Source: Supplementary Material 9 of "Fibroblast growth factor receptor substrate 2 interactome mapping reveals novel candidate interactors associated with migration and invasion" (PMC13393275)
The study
The authors work with cultured human medulloblastoma (childhood brain tumour) cells. FRS2 binds fibroblast growth factor receptors and links them to signalling inside the cell. They ask where FRS2 is in the cell, which proteins are near it, and whether its level affects cell movement and invasion.

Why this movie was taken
It is part of the basic description of FRS2 in living cells. UW228 cells stably express extra FRS2 fused to the fluorescent protein mNeonGreen (shown in grey) and a nuclear marker, mCherry-Nuc (red). Cells sit on a collagen-coated surface (collagen IV in the methods, collagen I in the figure legend) in regular growth medium; no added growth factor is mentioned. Widefield microscope, 40x objective, one image every 3 min; the printed clock runs from 0 to 57 min. Single panel. Scale bar 25 µm. The file has no descriptive caption, so which feature it was chosen to illustrate is unsure.

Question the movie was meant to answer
Where in the cell is tagged FRS2 found, and does its distribution change over time?

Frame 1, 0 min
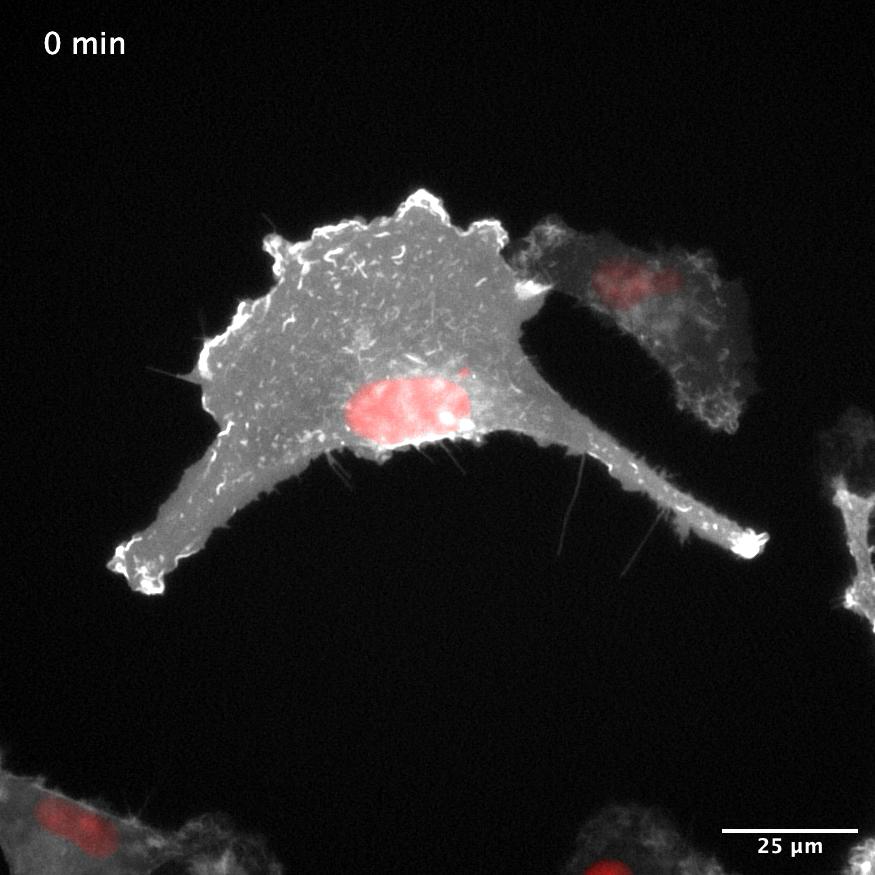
FRS2 is an adaptor that, in other work, is held to the inner face of the plasma membrane by a fatty-acid (myristoyl) anchor. It docks on FGF receptors there, and once phosphorylated it recruits GRB2 and SHP2 to drive MAPK and other signalling. With no FGF reported as added, this movie probes where extra tagged FRS2 resides in medulloblastoma cells in regular medium, and whether it relocates.

The central cell is spread and looks polarised: a broad, ruffled lamella faces away from the nucleus, which sits near a concave, probably rear, edge between two long extensions. Fine fibres along that edge could be retraction fibres, but one frame cannot establish migration. FRS2-mNeonGreen outlines the cell and its thin protrusions, as expected of a membrane-anchored protein, and is strongest in the marginal ruffles and extension tips. In widefield, folded or thick membrane also looks brighter, so true enrichment is unproven.

Short curved rods and dots across the lamella may be small dorsal membrane folds or tubular endosomes; a hazier pool and bright spots beside the nucleus probably include internal membranes. The small mCherry-Nuc body next to the nucleus may be a micronucleus. Dimmer neighbours, probably expressing less FRS2, also show signal in ruffled edges.

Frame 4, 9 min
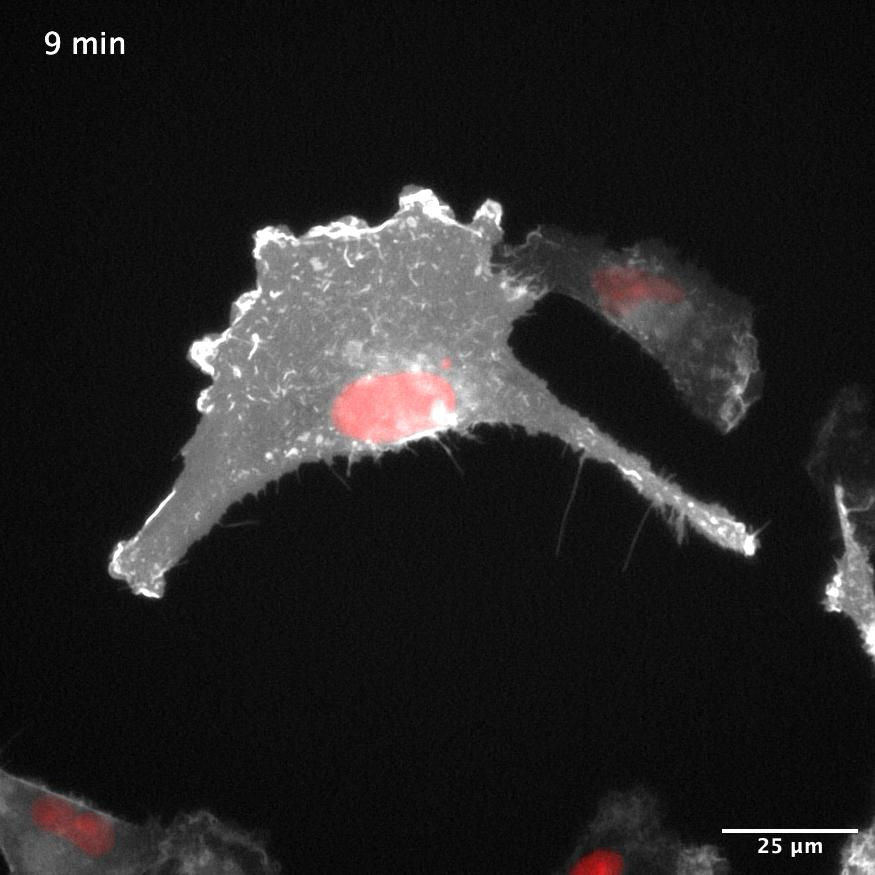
The cell keeps remodelling its membrane edge without wholesale relocation of FRS2. Marginal ruffles fold and re-form within 3 min while most of the front gains little ground, and by 9 min they stand as separate lobes. A thin, dim sheet that pushed out between ruffles at 6 min was gone by 9 min. Actin-driven protrusions probably fail to adhere and fold back. Flat sheet is dim and folds are bright, so stacked membrane may explain much of the edge signal.

The main gain is on the side away from the neighbour: the hollow edge above one extension fills outward by about 4 µm and a ruffled lobe beside it advances about 2 µm. The nucleus shifts 2-3 µm that way, and its small companion body moves with it, which fits a micronucleus. The flank facing the dimmer neighbour pulls in about 2 µm, leaving bright strands at the contact.

The other process draws its tip in by 1-2 µm, and the large FRS2-bright knob there shrinks to a small cap. The two long rear fibres keep their outer ends nearly fixed, supporting attached retraction fibres.

The lamellar rods rearrange too fast to track at this interval, so folds and tubular endosomes both remain possible. The perinuclear pool and bright spot persist.

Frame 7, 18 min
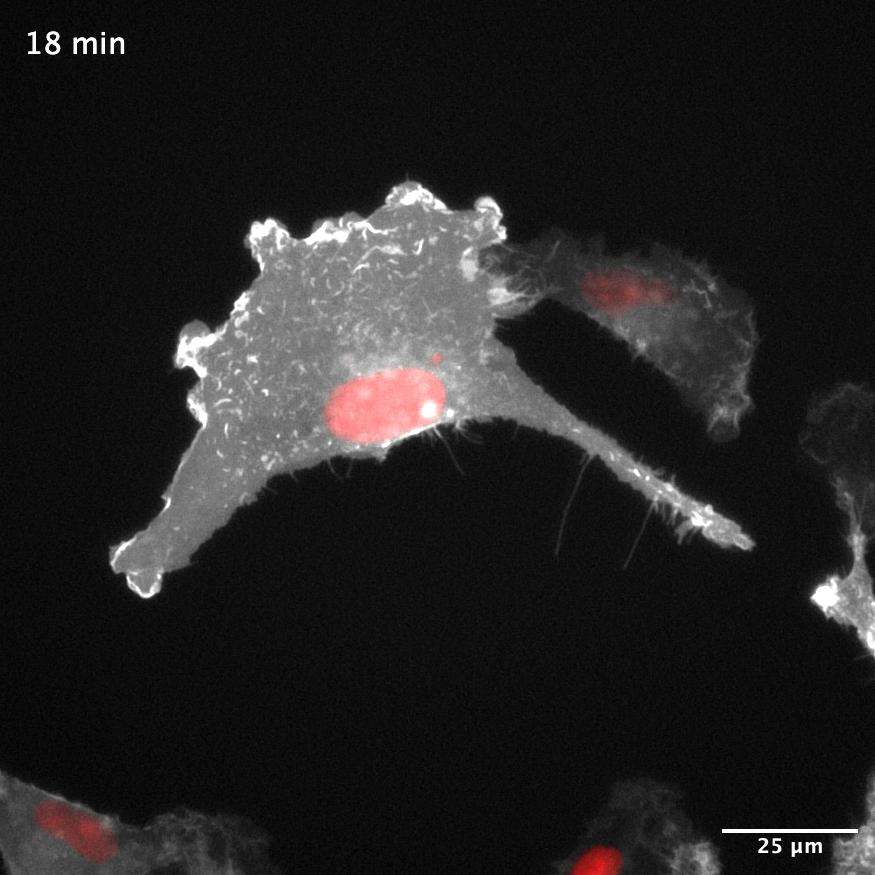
The cell is ruffling its upper surface as well as its margin. By 12 min a bright, curved ridge reaches several micrometres inward from the front, and by 18 min wavy ridges and shorter rods fill this zone. Collapsing ruffles probably feed membrane rearward, so at least some lamellar rods are likely folds carrying FRS2 rather than endosomes. The front still gains only about 1 µm, and the side lobe about 2 µm. The process beneath the neighbour has lost its bright tip by 12 min; folds remain further back along its shaft, so this end has stopped ruffling.

The flank beside the neighbour withdraws roughly another 3 µm while bright strands still bridge the contact, and the nucleus and its companion shift 1-2 µm away. The neighbour does not retreat: its ruffled tip advances 2-3 µm after the withdrawing flank and its nucleus moves nearly 2 µm the same way after 12 min. Mutual repulsion is therefore doubtful; the neighbour may be following or pushing.

The bright spot at the nucleus separates again into the two bodies that were distinct at 0 min, a larger one over the nucleus and a smaller one beside it. Both have moved with the nucleus. They could be large vesicles or clustered membranes that touch or overlap, so fission need not be invoked. FRS2 shows no wholesale relocation.

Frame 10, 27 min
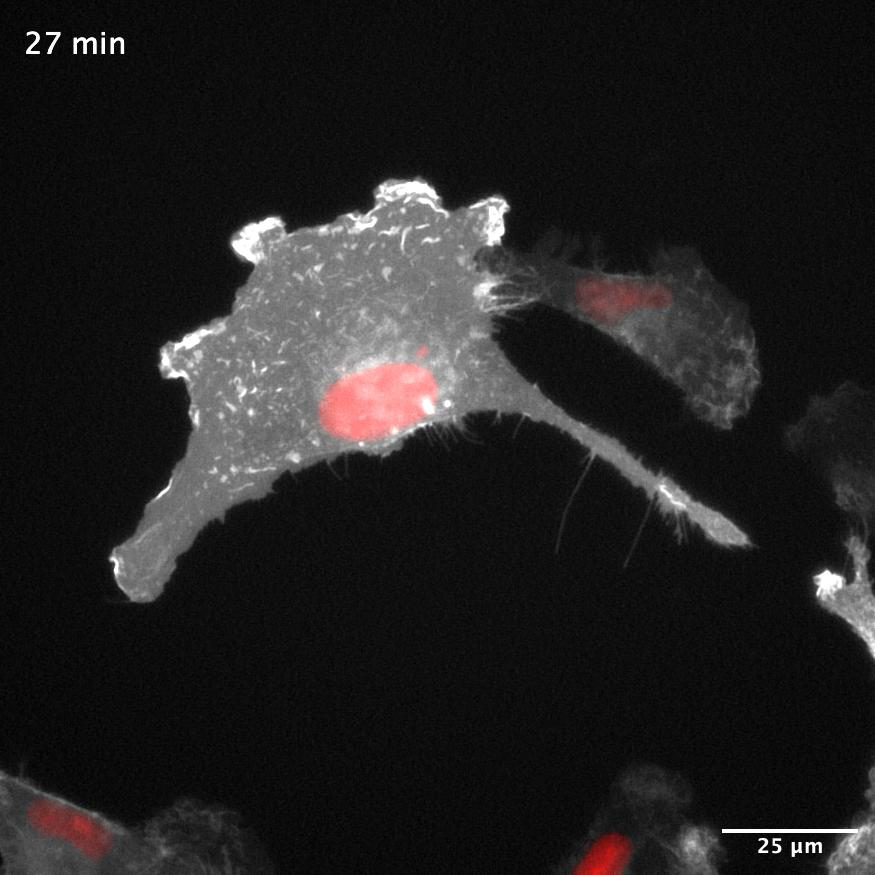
The cell is still gaining ground on the side away from its neighbour: the two lobes there advance about 3 µm while the front lobe gains little. The neighbour-side flank draws in 1-2 µm, leaving strands across the contact, and the nucleus and its companion follow the advancing side by 1-3 µm. The neighbour's ruffled tip follows the withdrawing flank by about another 1 µm. The long process beneath the neighbour thins with its tip nearly in place, as expected if an anchored tail is being stretched or drained. This strengthens a slow shift toward the far side, whatever its cause.

Ruffling has narrowed to discrete lobes. The margin between the two advancing lobes was ruffled at 18 min and is now smooth, with FRS2 there no brighter than in flat lamella. FRS2 brightness therefore follows folding, not the edge itself.

Long dorsal ridges give way to short rods and patches, probably broken-up folds, though endocytic membrane is possible. The larger nuclear-side body changes from round to elongated by 24 min, suggesting a deformable compartment. The perinuclear pool persists and stands out slightly more against the flat surface, as inward traffic or a thicker cell body might produce; FRS2 still shows no wholesale relocation.

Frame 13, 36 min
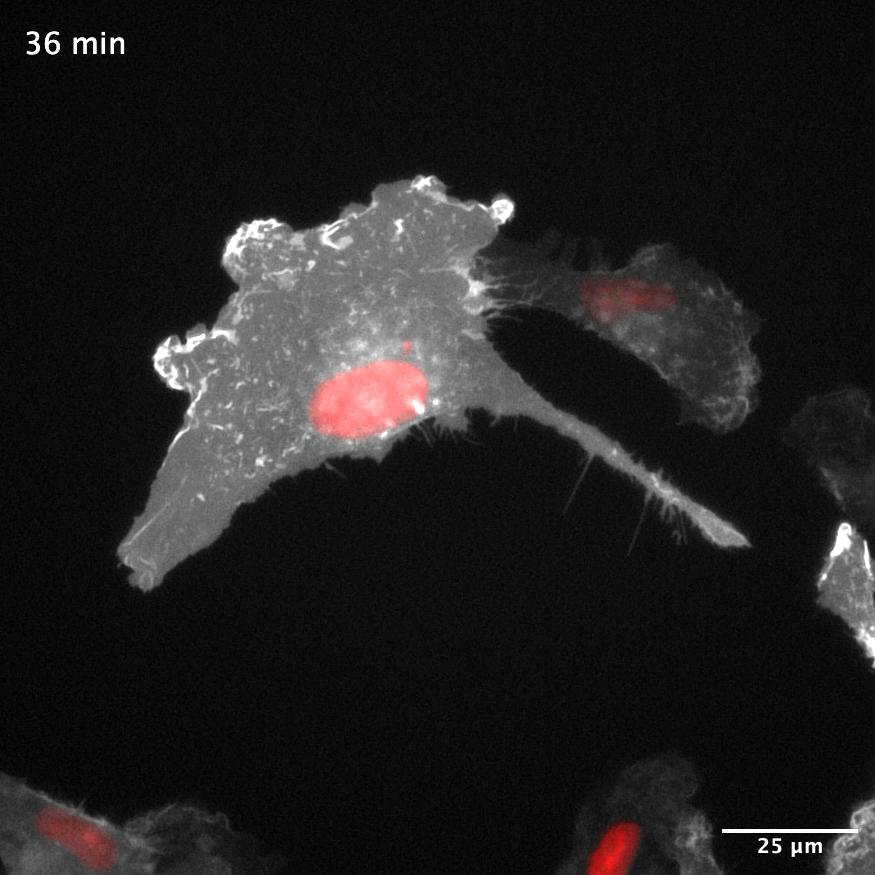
The cell keeps sliding toward its far side, now more by spreading its far flank than by pushing its front. The hollow edge between the nearer lobe and the trailing extension fills outward by roughly 3 µm, while the lobe itself gains about 1 µm and the front barely advances. The nucleus, its companion and both bright FRS2 bodies beside it shift about 2 µm the same way, as they have throughout, so all four probably ride in one central cell body.

The contact flank draws in only about another 1 µm, its strands still bridging, and the neighbour's nucleus now drifts slightly away. The extension tip retracts 2-3 µm, losing its bright rim and keeping lengthwise creases, probably slackened membrane. One long retraction fibre shortens by several micrometres after 33 min, suggesting that its outer anchor released.

FRS2 still follows folding: much of the front lobe's bright ruffle gives way to dim, flat sheet, while the advancing lobe nearest the front broadens and fills with curled folds. A partly visible cell at the field's edge extends a similarly bright tip.

The perinuclear pool keeps its brightness while the flat surface slowly dims, probably by bleaching, so relative to that surface it has risen. The change is small and could reflect inward traffic or a thicker cell body.

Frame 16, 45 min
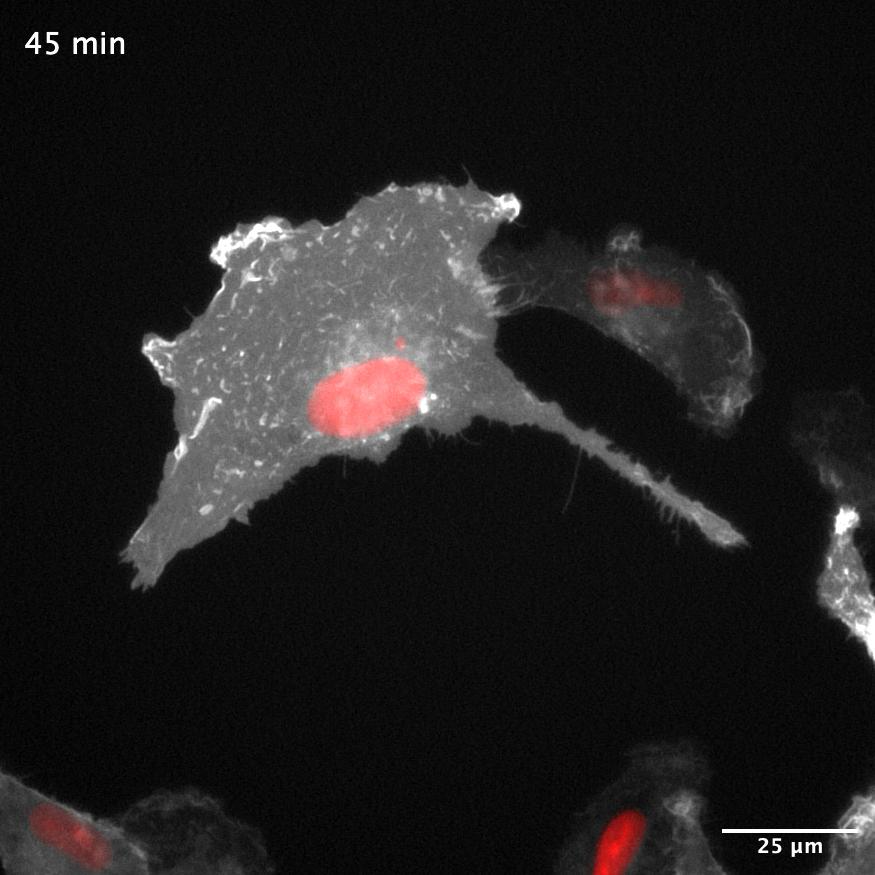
The cell keeps spreading parts of its far side but has stopped translocating. Both advancing lobes gain about 2 µm and the margin between them fills outward by 2-3 µm, yet the nucleus barely moves. Below the lobe nearer the extension only the notch fills, by about 2 µm; the rest of that flank and the extension edge draw in by about 1 µm. The flank facing the neighbour reverses, edging back 1-2 µm with strands still bridging, so the earlier withdrawal was not steady repulsion. The neighbour's nucleus drifts 1-2 µm the other way.

One ruffle shows how FRS2 signal moves off the edge. A line along the far flank thickens into a ridge by 39 min, then stays inside as flat, dim sheet extends past it, and is shorter and broken by 45 min. The front re-ruffles at 39 min and is mostly smooth by 45, leaving small loops behind it: folds or perhaps macropinosomes.

The retraction fibre nearer the tail tip is gone by 39 min, supporting anchor release. Beside the nucleus, the larger bright body stays elongated as it clears the nuclear edge and comes to lie against the smaller one. The perinuclear pool changes little, so FRS2 is redistributing mainly locally with the membrane.

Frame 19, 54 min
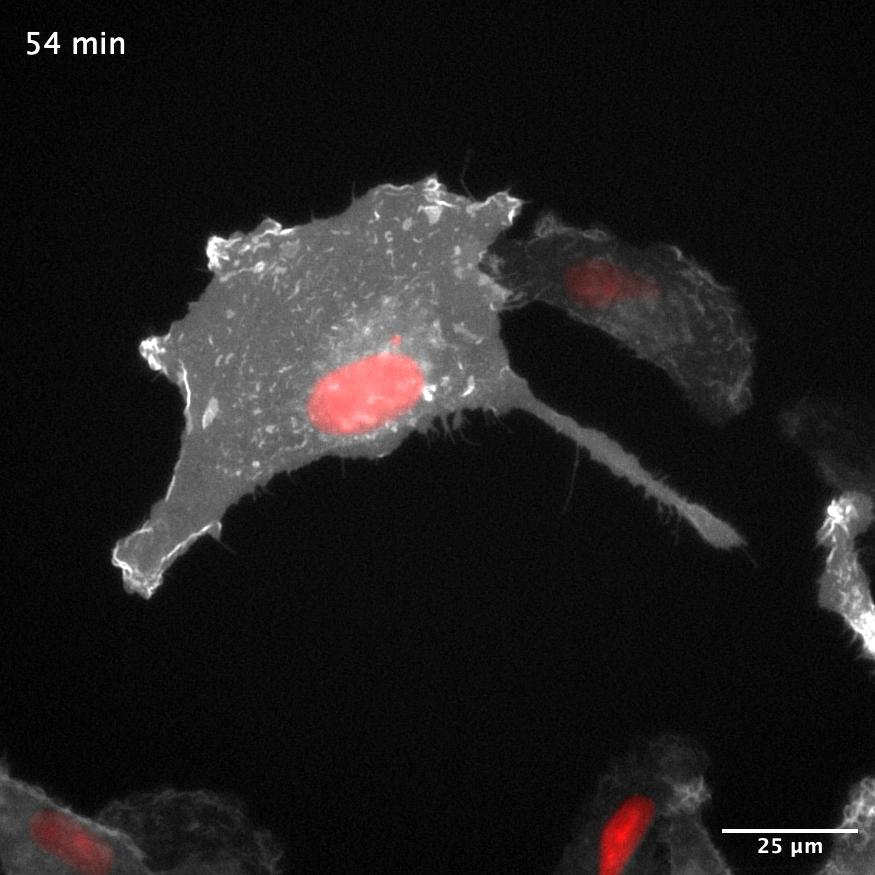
The cell has switched where it protrudes. The extension called trailing in earlier notes refills: its creased, frayed tip becomes a smooth, dim sheet by 48 min, then folds into a bright ruffled rim by 51. It gains only about 2 µm, but it is now protrusive, so "trailing" no longer fits. Meanwhile the hollow between it and the next lobe deepens as the far flank draws in about 2 µm, probably pulled taut between two anchored lobes. The ridge left inside that flank shrinks to a compact patch, either a collapsed fold or a large endocytic compartment.

The other long process becomes a narrower stalk, and the rear edge near its base pulls in, baring short fibres that fit retraction fibres. The neighbour's nucleus moves about 6 µm toward this cell, most of it after 48 min, and its contact-side edge ruffles, further weakening a repulsion reading.

The main nucleus stays put. Beside it the two bright bodies come into contact. FRS2 brightens within 3-6 min as flat sheet folds: local redistribution on the surface, while the perinuclear pool persists and is again slightly more prominent relative to flat membrane.

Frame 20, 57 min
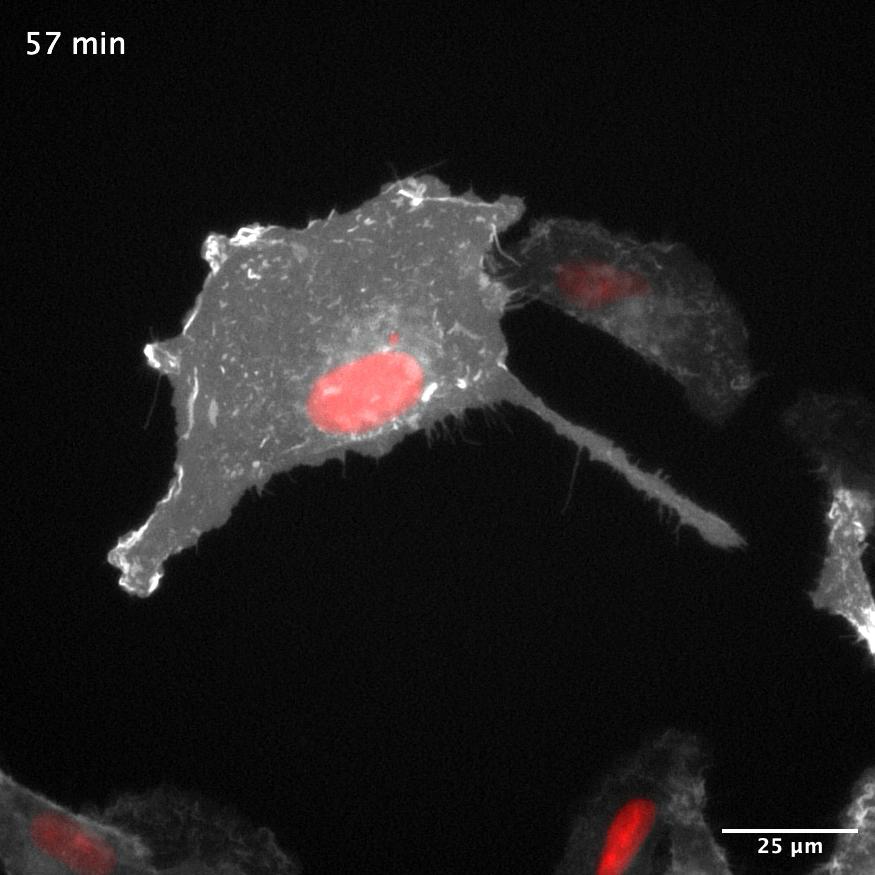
The cell is still redistributing its protrusions while its body stays put. Along the far flank, flat sheet advances about 1 µm past the bright edge line, leaving it inside as a ridge, much as at 39 min. The front repeats this: dim sheet fills the dip beside the corner nearest the neighbour, with a long FRS2-bright line behind it. The margin between the two far-side lobes does the opposite, drawing in and gaining a bright fold, so the lobe nearer the extension stands as a narrower stub. On the refilled extension, the inner rim flattens while the outer edge folds.

The compact flank patch shrinks, so it was transient membrane, though fold or endocytic compartment stays open. The two bodies by the nucleus, in contact at 54 min, now appear as one elongated body: alignment, overlap or fusion would look the same. The neighbour's nucleus has nearly stopped, moving less than 1 µm.

Over 57 min, FRS2 marks the cell surface, brightest where membrane is probably stacked, plus a persistent perinuclear pool. Its surface pattern changes locally within minutes. In front of the nucleus the pool rises from about 1.1 to 1.4 times the flat-surface signal, a modest shift that inward traffic or a thickening cell body could explain; the movie cannot separate these, or true enrichment from folding.

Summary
In other work, FRS2 is lipid-anchored to the inner plasma membrane and links FGF receptors to MAPK signalling. Here the cell carries tagged FRS2 through constant surface remodelling, which is probably actin-driven. At 0 min FRS2 marks the ruffled front, both extension tips and scattered lamellar rods. By 18 min long ridges lie behind the front, probably collapsing ruffles.

Until 36 min the cell shifts toward the side away from its neighbour: the far side advances, the nucleus moves about 7 µm, and the contact flank withdraws while strands still bridge it. The neighbour's ruffled tip follows that flank by about 5 µm up to 27 min. By 45 min the nucleus has nearly stopped and the contact flank has started to re-advance. The neighbour's nucleus moves about 6 µm toward this cell between 45 and 54 min. Simple repulsion does not explain the movement.

Protrusion also switches sites. One extension tip loses its bright ruffles by 36 min and regains them by 51 min. The other process loses its bright tip by 12 min, draws in a few micrometres and thins while staying largely anchored.

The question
The movie answers partly. Tagged FRS2 lies across the cell surface, brightest in ruffles and folds, with a hazy pool and bright bodies beside the nucleus; 0, 18 and 57 min show this. Endogenous FRS2 in Hep3B cells is likewise mainly at the plasma membrane, with some diffuse and vesicle-like cytoplasmic staining [PMC3250484]. The surface pattern changes within minutes as membrane folds and flattens: one extension tip is bright at 0 min, dim at 36-45 min and bright again at 57 min. There is no wholesale move between surface and interior, but the pool in front of the nucleus rises from about 1.1 to 1.4 times the flat-surface signal.

Total signal falls by about a quarter, probably by bleaching, so only relative changes can be read. Widefield cannot separate enrichment from stacked membrane, surface from cytosolic signal in flat regions, or pool growth from a thicker cell body. There is no membrane reference, endogenous FRS2 or FGF stimulation, and only one cell is well resolved.

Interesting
1. The small mCherry-Nuc body, probably a micronucleus, circles about 30° around the nucleus between 0 and 57 min and comes 1-2 µm closer to its centre. The nucleus tilts the same way by only about 15°, mostly before 27 min, so rigid rotation explains at most part of it; the body probably also moves along the nuclear edge. The motion is sure, the cause unknown. Test: DNA and lamin labels, with dynein or LINC-complex disruption.

2. Two bright FRS2 bodies persist beside the nucleus from 0 min. The larger goes from round (18 min) to elongated (24 min); the two touch at 54 min and look like one at 57 min. They could be late endosomes, macropinosomes or an overexpression artefact; bright perinuclear spots also occur in other cells of this study. Persistence is sure, identity and fusion are not. Test: RAB7, LAMP1 and dextran labelling, plus endogenously tagged FRS2.

3. One extension restarts ruffling while the other stays quiet after losing its bright tip. The cell may ration protrusion between sites through tension or local Rac signalling, and FRS2 might contribute or merely ride along. This is weak evidence from one cell. Test: an inert membrane marker, a Rac biosensor, FRS2 knockdown and FGFR inhibition.

